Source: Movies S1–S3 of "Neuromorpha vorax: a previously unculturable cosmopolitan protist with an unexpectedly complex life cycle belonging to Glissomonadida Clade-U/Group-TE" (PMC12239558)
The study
The authors isolated this small cercozoan (order Glissomonadida) from the root zone of maize, grew it from single cells in soil-extract buffer with bacteriophage lysate as food, and described its cell forms and behaviour by light and electron microscopy.

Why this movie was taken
It is part of the basic description of the living cells. Wild-type, unlabelled cells were imaged through the bottom of culture wells on an inverted microscope with a monochrome camera. There is no fluorescent marker; grey levels are optical contrast only, and the opening view looks like differential interference contrast. The file probably shows three clips in turn, at different magnifications: free cells with two flagella, a cell on a particle, and a small cell of a feeding (trophic) form. Where each clip starts, the exact lysate dose, frame interval and scale are not given. The clumps in the opening view are not identified.

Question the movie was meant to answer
What do the cells look like in each clip, how do they move, and does their shape or behaviour change over time?

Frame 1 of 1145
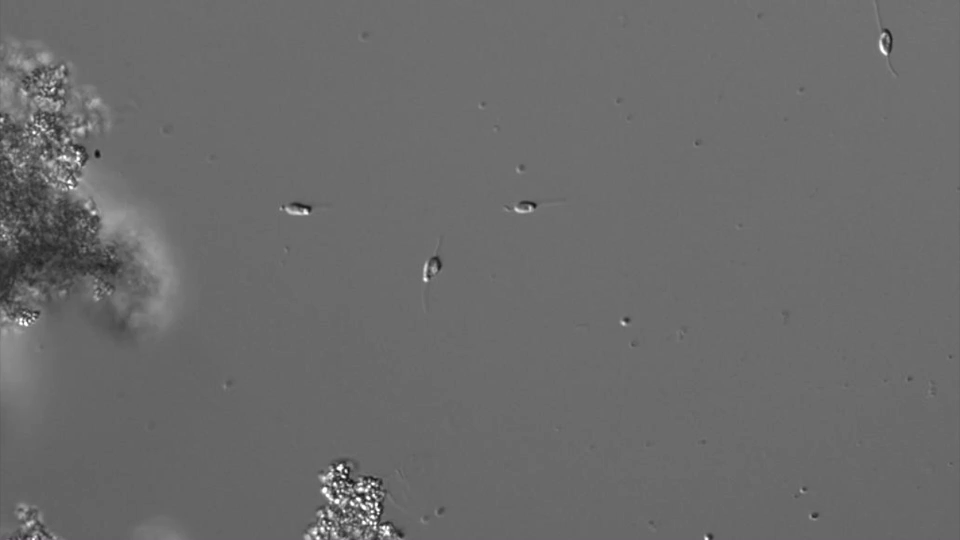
The four cells lying free of the clumps are in the flagellate form of *Neuromorpha vorax*. Each is a compact, smooth, oval-to-spindle-shaped body, and on several of them a fine filament extends from each end, as expected if one flagellum points forward and the other trails. In other glissomonads, dynein-driven bending moves the flagella, and many species glide with the long posterior flagellum against a surface while the anterior one beats or sweeps ahead. These bodies and flagella are sharp in a single focal plane, so the cells are probably on or near the well floor, but one frame cannot show whether they glide, swim or rest, or which end leads.

The cells are well separated and point in different directions, with no sign of a shared heading. None has visible pseudopodia or is engulfing anything. The granular clumps could be lysate debris, bacterial remains or aggregated cells; the phage particles themselves are far too small to resolve here. Smaller specks scattered between the cells are also unidentified.

The movie will test how this streamlined form moves, and whether cells on particles or in the trophic form change shape, for example by softening the cortex and extending actin-based pseudopodia, as feeding cercozoans often do.

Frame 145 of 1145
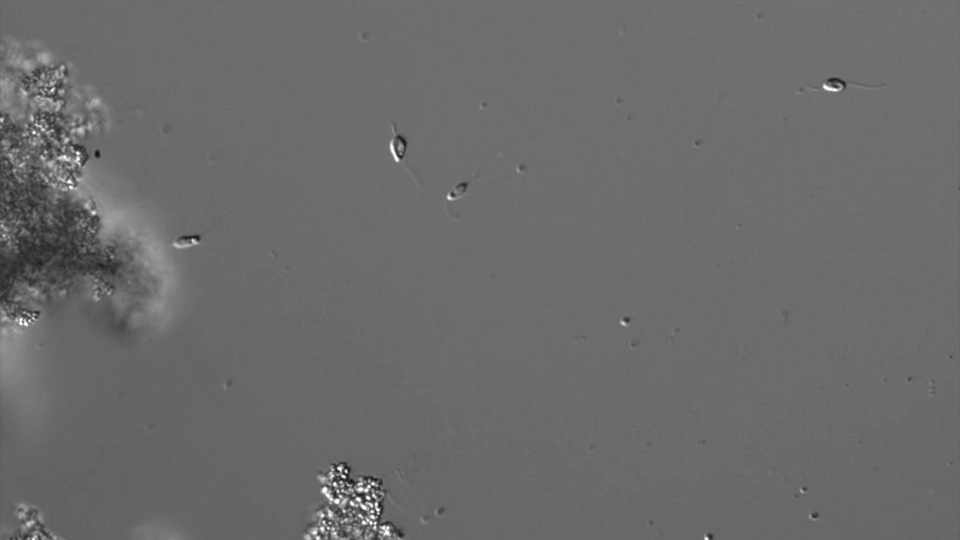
The flagellates are gliding along the well floor, as the clip's caption ("Gliders", real time) confirms. Each moves smoothly in focus for several body lengths with the shorter filament leading and the longer one trailing, settling which end is anterior. The bodies keep their compact outline without pseudopodia, so flagella rather than cell deformation probably drive this.

The isolated cell's sharp turn shows how the long flagellum meets the surface. While the body pivots, the outer part of the trailing flagellum lies still on the floor, and when the cell leaves on its new heading the flagellum bends into a corner and follows the old track instead of swinging out straight. It therefore appears to hold the floor along its length, as expected for gliding on the posterior cilium in soil relatives (PMC6133090). In *Chlamydomonas*, motors pull on surface-attached flagellar membrane proteins (PMC3679542); whether this cell does the same is unknown.

Two cells hold fairly steady courses, one ending beside the large clump without visible contact. The fourth swings round near the trailing flagellum of a neighbour crossing its path, perhaps after touching it, but the isolated cell turned with no neighbour near, so contact is not required; the anterior flagellum may steer. Nothing here demonstrates attraction to the clumps.

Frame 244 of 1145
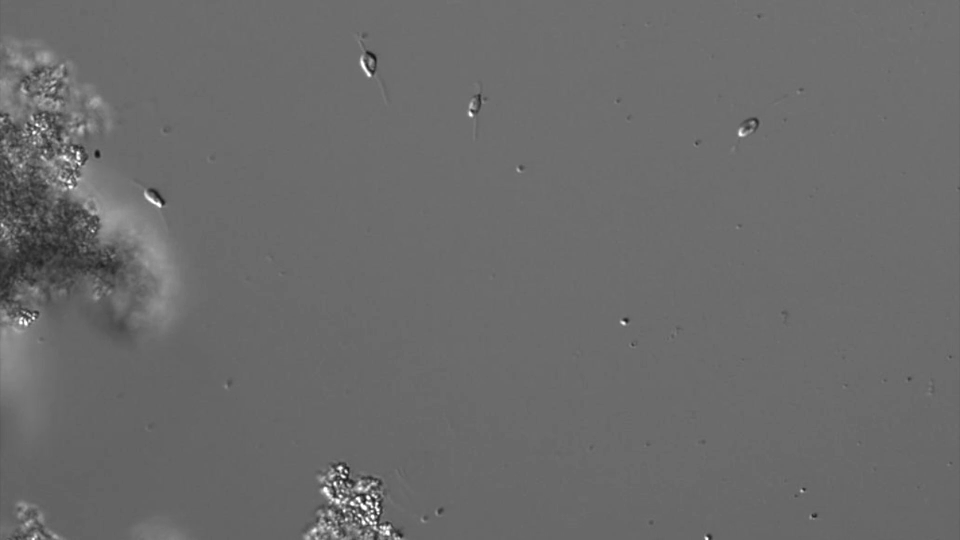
The flagellates keep gliding, and the cell beside the large clump now changes course instead of mounting it. It creeps at roughly half its neighbours' pace while its body swings away from the clump, anterior flagellum foremost, then picks up speed and skirts the margin. The slow pivot followed by an advance fits a cell probing an obstacle with its anterior flagellum and re-aiming. The clump's edge is out of focus here, so contact cannot be judged, and a spontaneous turn remains possible.

The other three travel about three to four body lengths at similar speeds, two of them curving gently in open water. A shared pace with independent headings suggests that each cell steers on its own while propulsion runs steadily.

Small specks do not seem to trigger feeding: the isolated cell passes one that lay at its anterior flagellum's tip and leaves it behind. Two others end with their front ends close to specks, but none forms visible pseudopodia or engulfs anything. Any uptake of phage-sized material would be invisible here.

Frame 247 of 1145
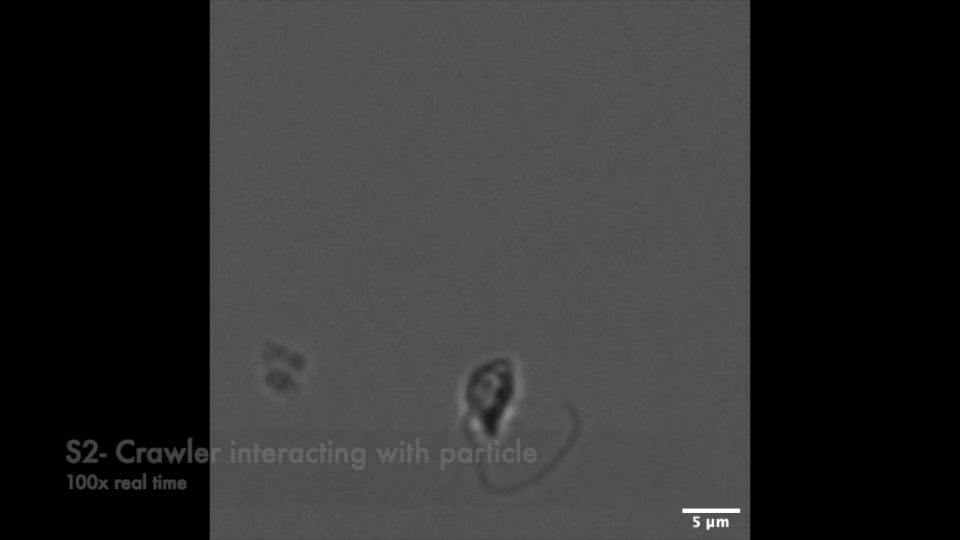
A different cell now enters the record: the clip has changed, so its shape is not a transformation of the gliders. The caption calls it a "crawler" and announces an interaction with a particle, at 100 times real time. By the scale bar the body is about 7 µm long and 4 µm wide, rounded at one end and tapering at the other, with internal granules or vacuoles. It still carries a flagellum, which sweeps in a wide arc past the tapered end and is roughly 15–20 µm long, so crawling does not require its loss. A second flagellum is not distinguishable.

The cell has not touched the blurred granular cluster, probably the particle, roughly 14 µm away. No pseudopodia are evident. If crawling relies on actin-driven deformation of the cortex, the outline should change as the cell advances; flagellum-driven movement could leave it firm. Flagellar beats will mostly be lost at this speed-up, whereas slow shape change should become visible.

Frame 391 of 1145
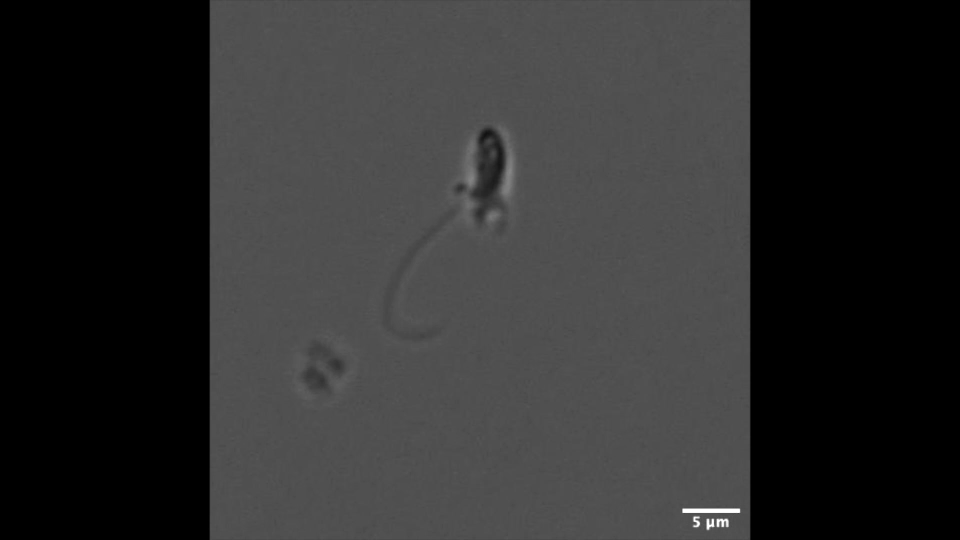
The crawler hauls itself along by a pseudopod, works at the particle and leaves without swallowing it. Well before contact it extends a branched arm about 8 µm; the arm's tip stays in place while the rounding body travels up to it, as if the tip had gripped the floor and the arm had shortened. This is the clearest support here for crawling by cortical deformation, probably actin-driven. A long flagellum and a shorter filament, probably the second, are carried throughout.

The cell then relocates abruptly. It dips partly out of the field, returns to touch the particle and appears on one side of it and then the other within a few frame steps, its body blurred as if lifted off the floor, so flagella may drive this part. It settles with its narrow end against the cluster, the flagellum looped over the same spot and a knobbed process extended behind. Two arms next embrace the cluster. The cell draws back on a thin strand, possibly a retracting arm or the flagellum, loses it, and finally moves off as a slim body about 23 µm away.

The particle ends about 3 µm from its start, but roughly 1 µm of that came before any contact, so only about 2 µm, with some turning of its lobes, belongs to the encounter. The cell probably adhered and tugged. The cluster keeps its lobes, so no bulk engulfment occurred; uptake of fragments or phage would escape detection. Probing followed by rejection is one reading.

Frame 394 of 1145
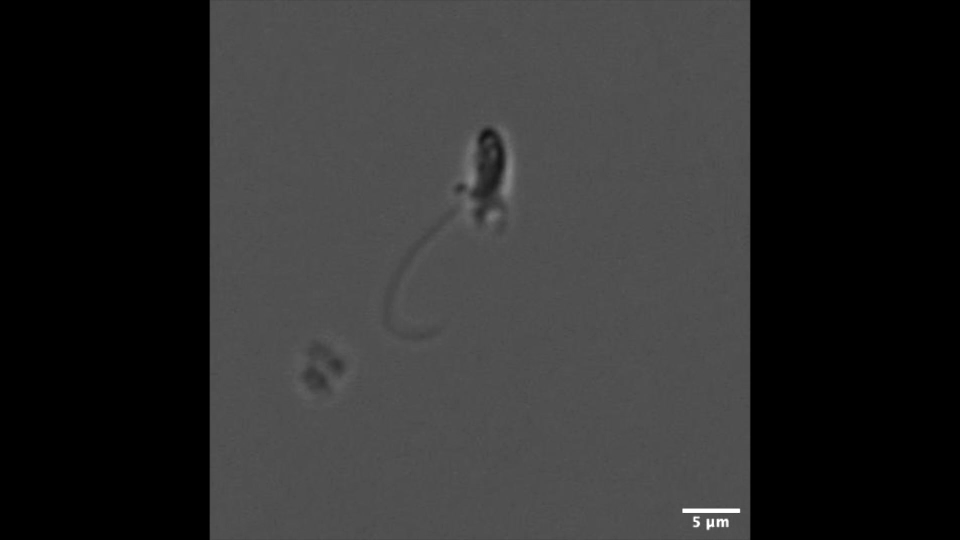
The crawler shows no visible change in this interval: its body, its curved flagellum and the particle about 23 µm away all keep the same shape and position. Even the faint flagellar tip is unmoved, although at 100 times real time a living flagellum would be expected to shift, so this is probably a held or repeated image. It should not be read as the cell coming to rest.

The still view does qualify the earlier "slim body". The cell is smooth and narrow only at the end away from the particle, while the end nearest the flagellum carries a small knob and short, irregular lobes. These could be pseudopodia not yet retracted, which would mean the cortex has only partly regained its streamlined form, or they could be material carried off from the particle. One posture cannot separate these, and no uptake is visible.

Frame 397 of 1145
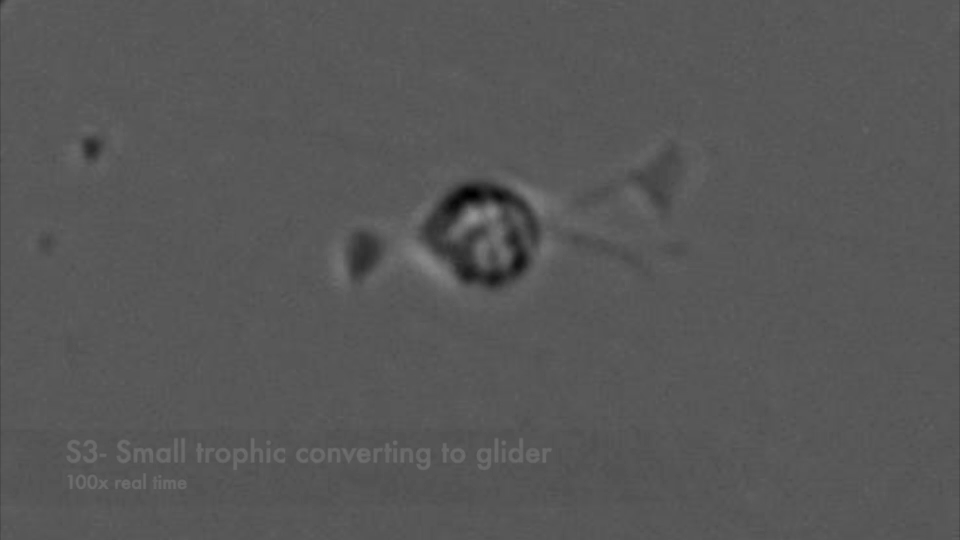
The crawler has not come to rest: before its clip ends it moves about 9 µm farther from the particle, its flagellum straightening behind it while the particle stays put. It still carries the knob and lobes, so it departs without fully regaining a smooth outline.

A different cell follows, captioned a small trophic form converting to a glider, again at 100 times real time. Its rounded body draws to a point on one side, opposite a small triangular patch, and on the other side extends thin branches, one widening into a faint fan. These are probably pseudopodia with flattened tips spread on the well floor, where actin assembly and adhesion could anchor the cell and enlarge its food-gathering reach. The patch beside the point looks separate, so a stalk hidden by the halo is a guess. The bright internal compartments may be vacuoles; their contents are unknown.

No flagellum is certain, though one thin process could be one. Conversion should involve withdrawing these arms and streamlining the body, but it has not visibly begun.

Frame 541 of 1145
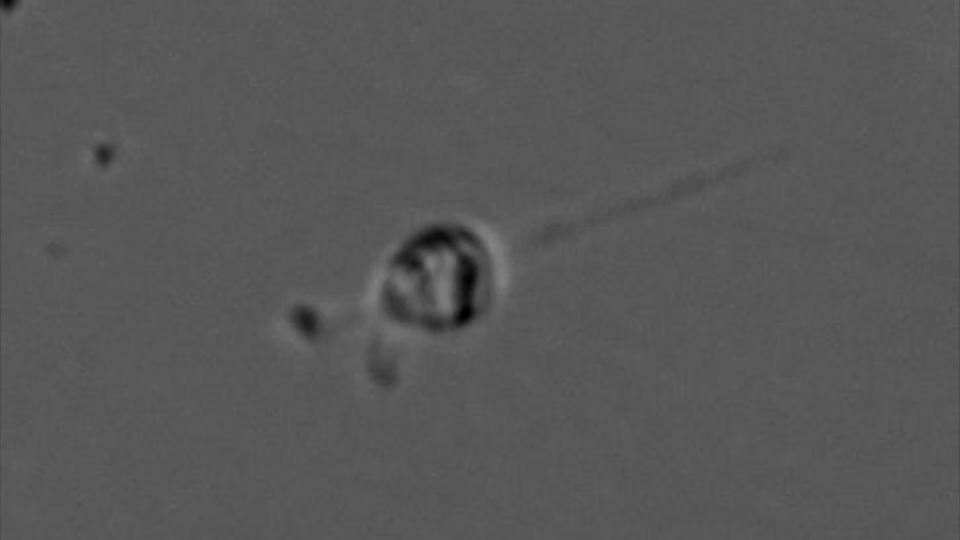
The trophic cell is actively remodelling its pseudopodia while staying round, so conversion to a glider is not yet evident. The earlier "separate" patch proves to belong to the cell: it is the spread tip of a stalked pseudopod, which splits into several short branches, some with knobbed ends. These tips change shape and direction repeatedly, as expected if actin assembles and collapses locally while adhesion is made and released.

Opposite them, the fan and forked branches give way early to one long, nearly straight process, about two to three body diameters long. A swelling lies successively farther out along it, and its tip briefly hooks. This could be membrane or cargo moving outward, though different swellings may form in turn. A flagellum cannot be excluded.

The body shifts about half its diameter toward the branched side, mostly late, perhaps pulled by those attachments. The internal compartments also rearrange, but no feeding is visible.

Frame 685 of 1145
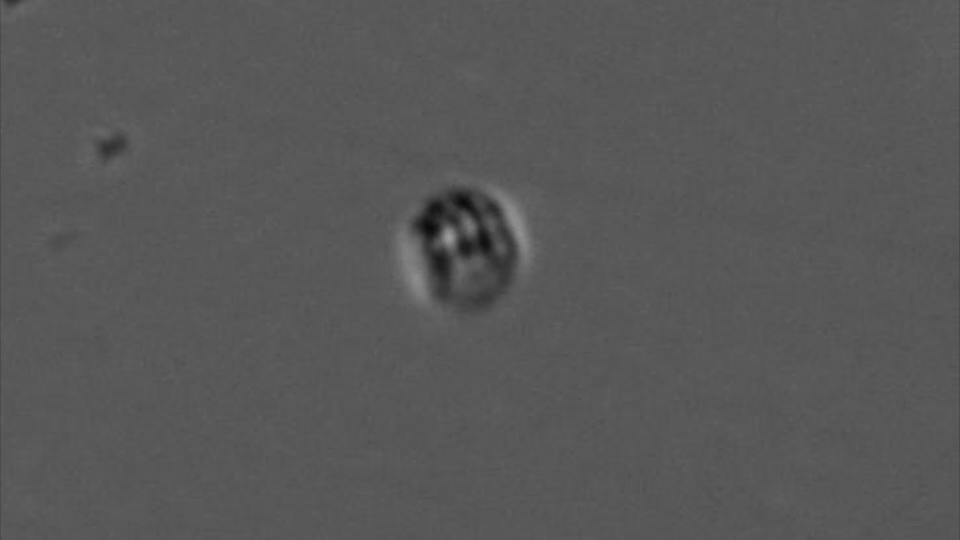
The trophic cell withdraws all its visible arms and becomes a compact oval, the first clear step toward the glider form announced by the caption. The long process goes first, shortening and bending until almost nothing remains. The opposite branches then lose the knob, thin to two short spikes and disappear, leaving no visible fragments. This order fits tip adhesions letting go, actin disassembling and the membrane being drawn back into the body. Shortening from the tip also makes the long process more likely a pseudopod than a flagellum, although loss of focus could hide a remnant.

As the branches go, the body shifts about a third of its diameter away from their side, reversing its earlier drift and supporting the idea that those attachments had held or pulled it.

The broad pale compartment gives way to smaller compartments and dark granules, perhaps through vacuole division, emptying or body rotation. No flagella or gliding are visible yet, so a temporary rounding remains possible.

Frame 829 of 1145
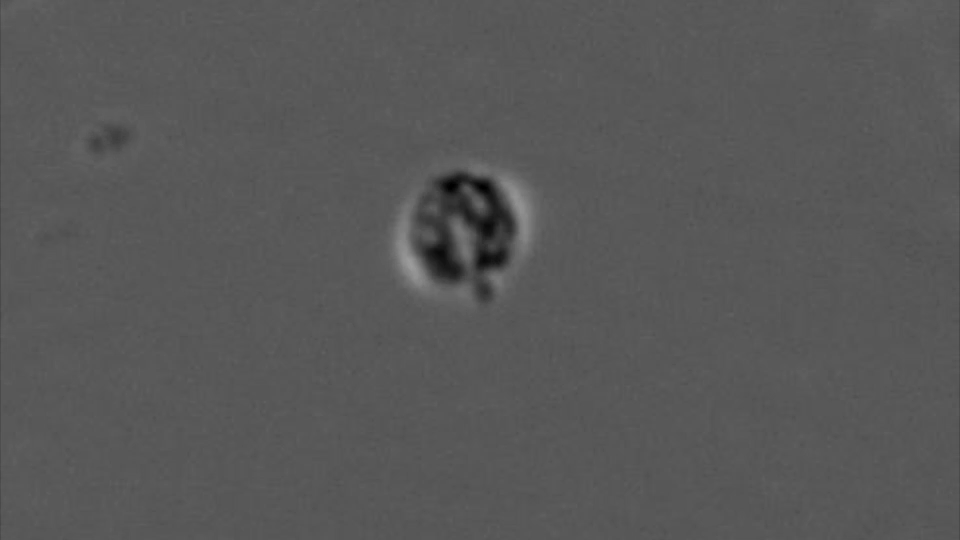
The trophic cell stays rounded and in place rather than streamlining, so its conversion to a glider pauses at a compact stage. The oval shortens to a nearly circular outline, and none of the long arms return. With few visible anchors and no flagellar propulsion, the body barely travels.

The surface is not inactive. A slight bump appears on one side, then grows into a small knob joined to the body by a narrow neck, and it persists at the same place. It could be a short new pseudopod driven by local actin assembly, or a membrane bleb pushed out where the cortex is weak. Expelled waste or the emerging base of a flagellum are also possible, but it is too blunt and short to call a flagellum.

Inside, pale compartments and dark granules keep changing arrangement, ending with a pale cleft that points toward the knob. Vacuole traffic, cytoplasmic streaming or body rotation could do this, and a slight focus drift adds to the change. No flagella are visible yet.

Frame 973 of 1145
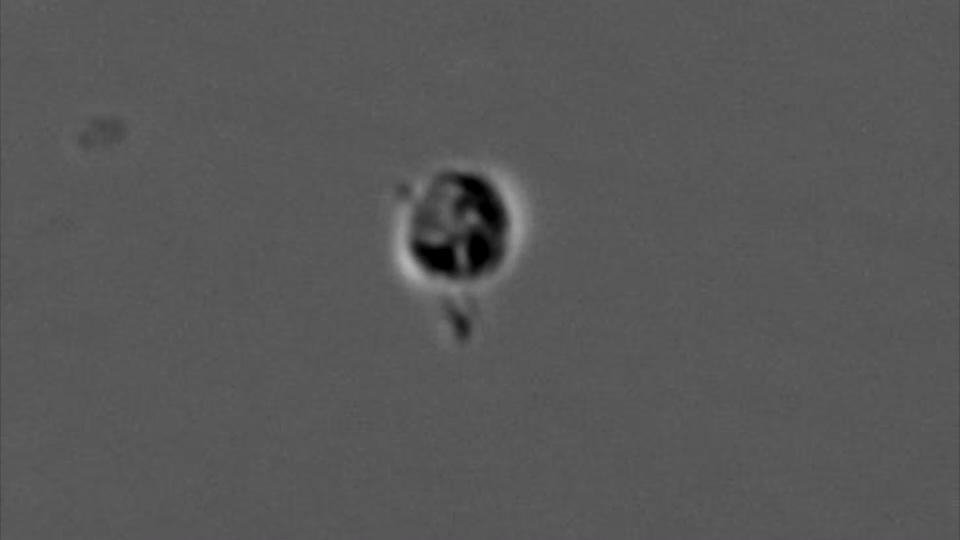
The trophic cell is pushing out new projections while its body stays rounded, so the compact stage is beginning to give way, but to what is still open. Its knob edges outward slowly and, late in the interval, its tip reaches nearly half a body diameter from the edge. As it lengthens, the part facing the body splays into faint strands rather than one stalk. A pseudopod rooted by several thin processes could look like this, with local actin assembly pushing out a tip that tests the well floor. A flagellum emerging folded, so that the knob is its bend, would fit the paired strands equally well. A plain membrane bleb is less likely now; shed material remains possible because the bright halo hides the link to the body.

A second, smaller knob appears late, well round the circumference from the first. It could be another pseudopod starting. Two projections would also match the cell's two flagella, although neither yet has a filament's length or bends as one.

The body hardly travels or elongates. Inside, dark material gathers along one flank and near the first knob, leaving the far side paler, through streaming, vacuole movement or body rotation. No flagellum is certain.

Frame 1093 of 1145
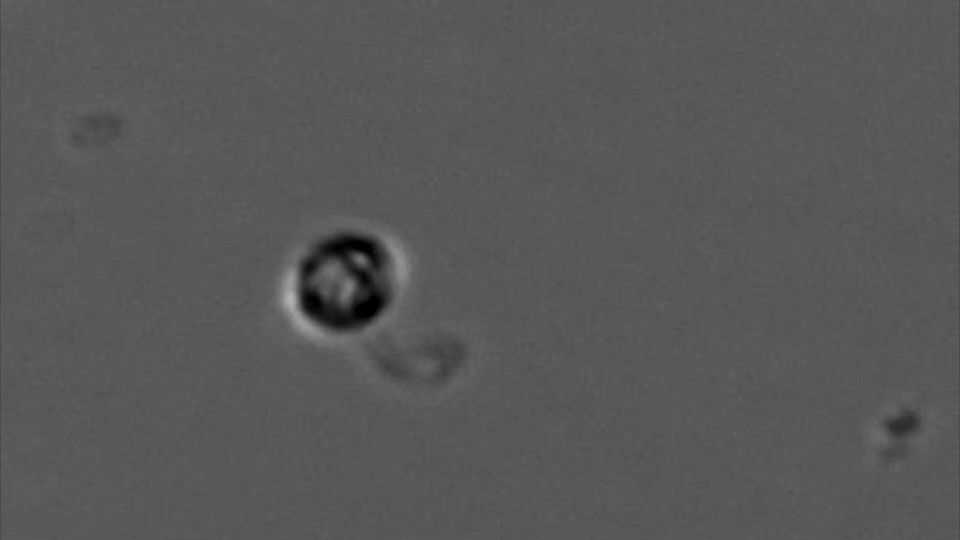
The trophic cell unfolds its flagella and begins to behave as a flagellate. The knob opens into a V and then straightens into a smooth, flexible filament more than a body diameter long, so it was probably the bend of a folded flagellum. A shorter, fainter filament beside it is probably the second. Their whole-length changes of pose fit flagellar bending better than the branching of the earlier arms, and unfolding suits this appearance better than fresh assembly.

The cell then swings on a tether. Late in the interval the body is thrown about one and a half to two body diameters out and back three times, while the far end of the long flagellum stays within roughly half a diameter of one place. That end is probably stuck to the floor, so the cell strains or is swept about it. A loose fleck often shifts the same way as the cell, so local flow may supply part of the force; the fixed speck rules out a shift of the whole field.

The body also changes outline. At the ends of these swings it is oval, then teardrop-shaped and, in one frame, a sharp spindle about twice as long as wide, similar to or slightly slimmer than the gliders, with the long flagellum leaving one pointed end and a speck near that end that could be part of the other. It looks round again in the next frame. So quick a reversal could be deformation, or a spindle seen from the side and then nearly end-on. The glider shape is glimpsed but not yet held.

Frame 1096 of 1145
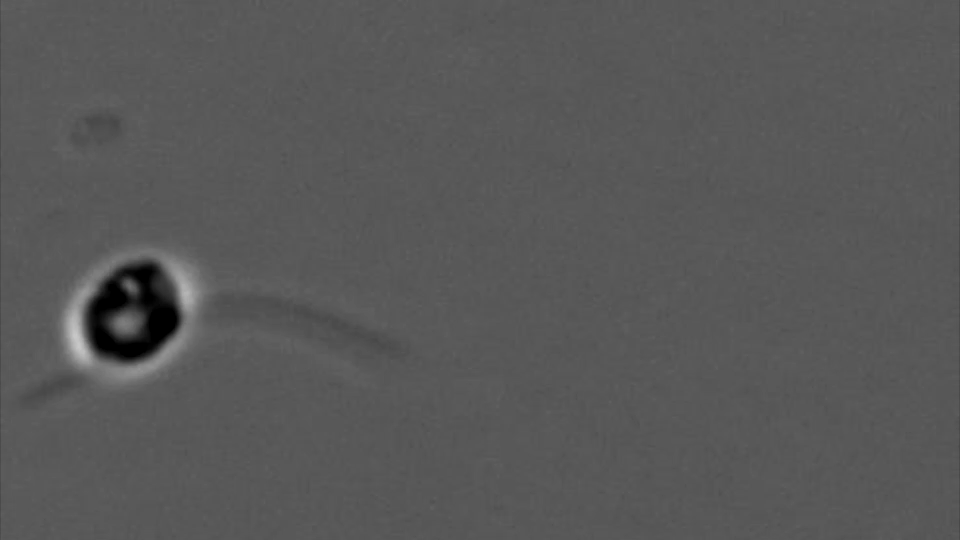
The trophic cell now takes up the flagellate arrangement and moves off. A short flagellum points ahead and a long one, just over two body diameters, stretches behind in a shallow curve, matching the gliders' polarity and supporting the second filament as the other flagellum.

The change is abrupt. The cell first barely shifts with its long flagellum still folded beside it, then covers a little over two body diameters in one frame step, toward its short flagellum. At 100 times real time that step could span seconds, so ordinary gliding could account for it. The rear tip of the straightened flagellum lies close to the place where its end had been held, so the body has travelled out to about the flagellum's full length; the tip may be only now coming free. A fixed speck stays put, arguing against a field shift, but the flow that may have helped to swing the cell could also have pushed it.

The body is slightly oval, roughly along the flagellar axis, rather than the spindle glimpsed during the swings. Either the cell departs before that shape is held, or it is tilted so that its length is hidden.

